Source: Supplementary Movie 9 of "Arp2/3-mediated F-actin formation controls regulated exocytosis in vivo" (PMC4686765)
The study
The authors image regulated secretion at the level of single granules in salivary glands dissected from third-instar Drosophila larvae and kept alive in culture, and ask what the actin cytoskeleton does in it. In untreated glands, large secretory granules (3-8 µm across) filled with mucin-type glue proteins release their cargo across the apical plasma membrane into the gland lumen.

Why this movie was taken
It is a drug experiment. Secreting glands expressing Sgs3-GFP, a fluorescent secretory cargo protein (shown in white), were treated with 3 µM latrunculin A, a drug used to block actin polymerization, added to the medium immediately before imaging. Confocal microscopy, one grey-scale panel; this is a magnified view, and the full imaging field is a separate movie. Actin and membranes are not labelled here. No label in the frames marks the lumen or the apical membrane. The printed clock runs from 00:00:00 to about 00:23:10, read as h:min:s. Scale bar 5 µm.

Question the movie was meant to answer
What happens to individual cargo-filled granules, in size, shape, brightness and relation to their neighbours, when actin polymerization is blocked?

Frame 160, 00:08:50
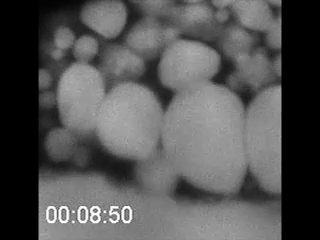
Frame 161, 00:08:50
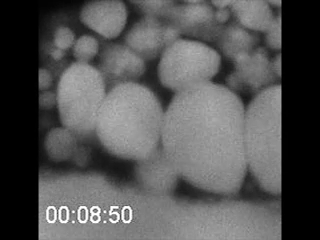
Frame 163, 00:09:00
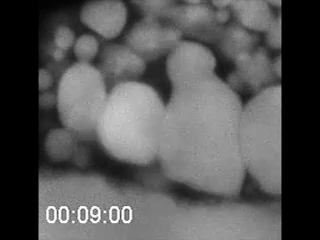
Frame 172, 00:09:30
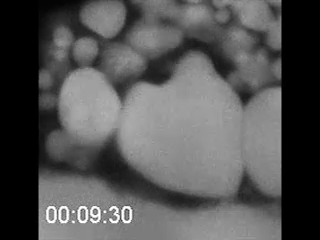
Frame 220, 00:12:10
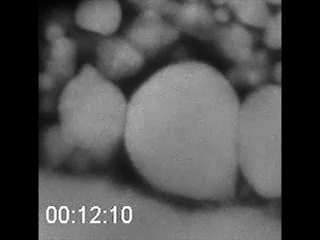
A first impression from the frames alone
Donors flash in one step before collapsing, sometimes above the recipient's brightness. Seen: at least three donors brighten by about a third to a half within one 10 s interval while still nearly full size, before they shorten into the recipient. At 13:50 and 22:20 the donor is brighter than the lobe it joins, and the recipient does not dim in step. Simple flow of cargo from recipient to donor does not explain an overshoot. Inference: a small pore first equalises pH and unquenches Sgs3-GFP, so the donor shows its true, higher cargo concentration; the neck then widens and cargo mixes. The flash would thus be an optical marker of pore opening that precedes membrane merger, and it would imply the recipient is already neutral, perhaps open to the lumen. Focus change and hydration-driven changes in cargo remain possible.

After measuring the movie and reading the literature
Glue granules light up as they fuse
When actin is blocked in fly salivary glands, all four stored glue granules that we could measure brightened within ten seconds as they joined a swollen neighbour and only then shrank into it, much as untreated granules brighten just before emptying, though the cause of the brightening was not tested.

What causes the flash is untested: no pH, membrane or lumen marker accompanies Sgs3-GFP in the drug movies. What is seen is narrower than the first reader wrote.

All 4 of 4 donors I could score, three in latrunculin and one in cytochalasin, brighten in one 10 s step and then shrink into a neighbour. They were chosen because they flash, and at least five other merges went unscored, so this is not a rate. The latrunculin donors rise 28-49%. Neighbours do not brighten, the dark level is constant, and each time point is merely stored three times, so display scaling or splicing is unlikely.

Two details change. Outlines grow by 17-30% at the flash in three donors. Overshoot is not clear in this movie: A exceeds its recipient slightly, D about equals it, and E exceeds only a blurred lobe. The gap is still clearly dark at the flash in only one of four (E).

The strongest case is in cytochalasin. A sharply focused dark granule doubles, 69 to 144, at constant area, exceeds its recipient by 8-14% and then shrinks. Focus, dilution and inflow from a dimmer recipient explain that poorly.

A similar flash occurs without drug: granules beside the apical membrane jump about twofold, then empty (candidates not all checked). The authors knew this. The Supplementary Figure 6 legend times plasma-membrane fusion by a change in Sgs3-GFP intensity. Their drug figures, spaced by minutes, skip the compound-fusion flashes, and I found no text on them.

Acidification quenches Sgs3-GFP in these granules, and fusion swells them. I infer that a pore opens, an acidic donor equilibrates with a recipient already neutral and perhaps open to the lumen, and quenching is relieved as the mucin starts to hydrate. This agrees with the first reader's core idea but not with 'before membrane merger', because exchange of contents already needs a pore.

Against this reading: two already-bright granules step up a further 12-16%; E's upper recipient lobe dims slightly as its donor rises; D was not quite steady beforehand; and in Arp3 RNAi the expanded bodies are dimmer than unfused granules. Inflow of cargo is not excluded for A and D.

I judge it a known fusion signature, seen at granule-to-granule fusion in four donors.

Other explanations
1. Focus or z movement, about 0.07. For: area rises in 3 of 4; D was mottled beforehand. Against: F doubles at constant area with sharp edges; neighbours do not brighten; all 4 then shrink into the recipient.
2. Cargo flowing from recipient into donor, about 0.15. For: area rises in 3 of 4, A and D end near recipient brightness, E's upper recipient lobe falls 135 to 128, and a large recipient could lose cargo invisibly. Against: F exceeds its recipient by 8-14% with no swelling. Not excluded for A and D.
3. Hydration or ionic change altering GFP brightness without pH, about 0.25 as main cause. For: swelling at fusion is documented; B and C brighten when already bright. Against: swelling alone dilutes and should dim.
4. Display scaling, compression or repeated frames, below 0.02: dark level fixed at 24-26 and no whole-field jump.
5. Flash precedes membrane merger: not testable at 10 s without a membrane label. Exchange of contents already needs a pore, so the flash can precede neck widening only; clear dark gap in 1 of 4.

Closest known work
Nearest: PMC4686765 (opened; the source), same reporter, uses an Sgs3-GFP intensity change as the mark of primary apical fusion. What is left as new is only that secondary donors show it at granule-to-granule fusion under actin block (4 donors).
PMC9813115 (opened by keyword): acidification quenches Sgs3-GFP; no exocytic flash in passages read.
PMC10501449 (opened by keyword): same glands; fusion onset shown by swelling (area +27%, volume +47%), compound exocytosis after BAR-domain gene knockdown; no brightening in passages read.
PMC11588341 (opened by keyword): granule acidification and homotypic fusion in maturation; no flash in passages read.
PMC11795275 (opened by keyword): sequential compound exocytosis detected with GFP cargo in beta-cells; different cell, no actin block.
PMC4474633, PMC7930027 (search abstracts only): pH-sensitive fluorescent proteins report exocytosis, the general principle.

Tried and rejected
Treating frames as independent: each time point is stored three times. Fixed-threshold area for E merged with neighbours; replaced by object-relative segmentation. Automated step detection gave many edge-motion hits (51 in the main movie), so no rate is claimed. On Arp3 RNAi the detector was dominated by drift. The cytochalasin 26:10 donor flashed by eye, but its ROI overlapped the recipient before the flash, so its ratio is not used. Clear overshoot in this movie: rejected (0 of 3).

